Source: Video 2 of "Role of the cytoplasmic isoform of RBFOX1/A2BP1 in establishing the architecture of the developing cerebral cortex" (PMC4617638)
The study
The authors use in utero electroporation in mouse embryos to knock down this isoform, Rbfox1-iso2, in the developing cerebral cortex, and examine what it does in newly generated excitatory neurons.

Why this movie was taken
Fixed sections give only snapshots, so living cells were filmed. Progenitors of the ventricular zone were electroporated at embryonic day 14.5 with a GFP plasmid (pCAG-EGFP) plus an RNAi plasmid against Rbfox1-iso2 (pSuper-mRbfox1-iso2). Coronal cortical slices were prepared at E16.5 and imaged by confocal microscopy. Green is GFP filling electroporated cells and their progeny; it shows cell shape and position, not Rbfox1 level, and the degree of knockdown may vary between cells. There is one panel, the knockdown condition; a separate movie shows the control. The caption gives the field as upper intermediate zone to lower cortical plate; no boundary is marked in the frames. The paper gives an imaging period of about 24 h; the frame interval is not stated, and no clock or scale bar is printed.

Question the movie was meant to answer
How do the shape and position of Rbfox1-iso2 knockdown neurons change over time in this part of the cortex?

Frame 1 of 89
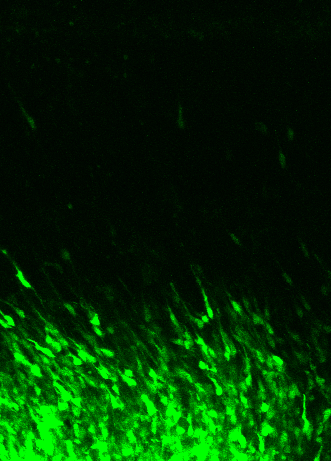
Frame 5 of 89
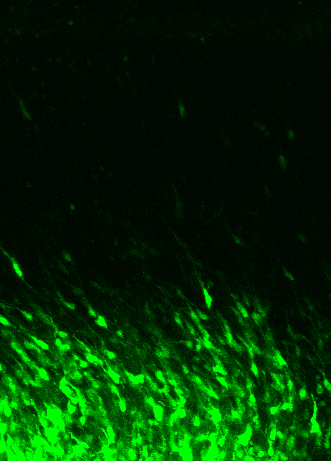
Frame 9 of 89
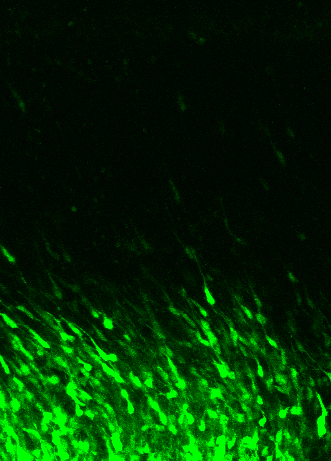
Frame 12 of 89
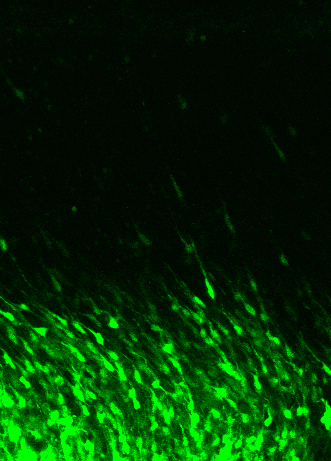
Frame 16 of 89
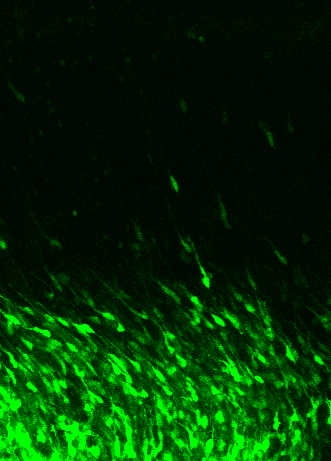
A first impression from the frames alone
Most neurons beyond the crowd are dim, while the most conspicuously branched ones are among the brightest. Frames: nearly all outer neurons that travel as slender bipolar cells (for example 53-68) are dim, while the star-shaped, sprayed and hooked cells (61-89) are very bright and mostly remain in the crowd. Established knowledge: co-electroporated plasmids tend to enter cells together, so bright cells often carry more RNAi plasmid. Inference: brightness may act as a crude internal dose scale, with heavily loaded cells branching and staying and lightly loaded cells escaping. Alternatives: outer cells may lie at the edge of the focal plane, be older with diluted plasmid, or bright cells may merely show branches better. GFP does not measure Rbfox1, so this is only a lead.

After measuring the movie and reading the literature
Dim leading neurons appear in controls too
Neurons ahead of the labelled crowd are about equally dim in a control slice and a knockdown slice, so their dimness alone does not show that cells with more knockdown stay behind; whether brighter cells branch more could not be measured reliably.

The test that would settle this, residual Rbfox1 against GFP in unsaturated stacks, cannot be done from the movie, and my branching score failed its own check. What follows is about position and brightness in one slice per condition.

The reader saw dim neurons ahead of the crowd and very bright branched ones within it, and suggested that heavily RNAi-loaded cells branch and stay while lightly loaded cells escape.

The dimness is real. Outer knockdown somata have medians of 45-59 of 255 over 12 sampled frames, while about 7-23% of pixels in the lowest bands are at ceiling. A few are brighter: one held 152-191. The five named branched cells are clipped at 253-254, so they cannot be ranked against their neighbours, and four dim bent or hooked sightings peak at 58-119.

The control slice has the same outer dimness: with cell number matched, the median is 55 against 56 in knockdown. By eye it also has at least two bright branched or star-like cells at frames 76-86. So the dimness does not need Rbfox1 knockdown.

Several results lean the other way. The control later sends bright neurons outward, 6 of 38 somata at frame 81 against 0 of 26 (p=0.07). In a fixed zone, bright control tracks advance (0.50 px per frame, n=45) and bright knockdown tracks do not (-0.04, n=10). In one deep band, control speed rises with brightness and knockdown speed does not. At one of three thresholds, 4 of 19 saturated knockdown objects had many ends against 0 of 38 in control, though most such hits are overlaps.

Bright tracks lie deeper in the crowd. Just inside its edge, late knockdown cells stall whether dim (-0.09, n=8) or bright (0.00, n=7), and control cells move whether dim (0.40, n=12) or bright (0.57, n=20). With position and time modelled, the brightness-by-condition term includes zero (-0.017 to 0.372). A stall of the whole crowd could explain why bright cells never emerge. Why leading cells are dim in both slices is untested; dilution, earlier exit and depth remain open.

The paper already supposes that strong RNAi stops cells at the border and weak RNAi slows them in the plate, and the sister paper repeats this. Only the brightness readout would be new, and it is not supported here. I put the dose reading near 15%.

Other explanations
1. Brightness reports RNAi dose and heavily loaded cells stay (about 15-20%). For: plasmids mixed 1 ug RNAi to 0.5 ug GFP; missing late bright outer tail; fixed-zone bright tracks -0.04 px/frame in KD (n=10) v 0.50 in control (n=45), dim 0.28 (n=62) v 0.18 (n=97). Against: with edge position and time modelled, the condition-by-brightness term is 0.176, bootstrap -0.017 to 0.372; dim KD crowd cells stall too; far outside late, brighter KD cells move faster, rho 0.51, n=16, p=0.044.

2. Dose drives branching (about 10%). For: 4 of 19 saturated KD v 0 of 38 saturated control objects at one threshold. Against: not robust to threshold, mostly overlaps by eye; bright branched control cells exist; four dim bent KD sightings.

3. Depth or focus dims outer cells (a likely contributor, about 40%). For: band-median within-track brightness ranges of 1.5-3.8-fold across both movies. Against: an outer KD cell held 152-191 over frames 16-52; thin processes are resolved. Depth is not recorded.

4. Earlier exit with diluted plasmid (plausible, untestable here). For: dim cells lie ahead from frame 1 in both movies.

5. Bleaching (unlikely): field mean stays 44-50.

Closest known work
PMC4617638 (source, opened): same movie; supposes that stopping place depends on knockdown strength; no GFP-brightness measure.

PMC4969621 (nearest other paper, opened, passages): same design for the nuclear isoform; border defects suggested when RNAi is strong, slowed CP migration when weak. No brightness measure in those passages. What remains new is only the brightness readout and its link to branching, and neither is supported here.

PMC12297979 (opened, passages): A549 cells; co-expression exceeds chance, but co-expressing electroporated cells had fewer plasmid copies. Cell line, so only a caution about brightness as dose.

PMC3899981 (opened, passages): review of RNAi by in utero electroporation; marker titration and sparse labelling, no brightness-position test in the passages.

PMC3728626 (search abstract only, not opened): slowly and rapidly exiting VZ populations.

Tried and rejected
Branch scoring by skeleton ends: run at three thresholds, rejected as unreliable because most hits were overlaps or noise and known branched cells were missed.

Raw brightness-speed contrast (z up to 4.2): mixes crowd depth and time; edge-relative bands and regression removed most of it. Bootstrap resampled track fragments, so its interval is probably too narrow.

Display bias: dimming branched cells left branches visible with rescaled contrast; clipping makes this approximate.

Bleaching: field mean steady. Exact repeated or spliced frames: all consecutive differences 11-21, no jump.

Drift: bottom-strip registration in KD summed to -25, -40 px, unreliable because cells there move; no correction applied and no clean fiducial found.

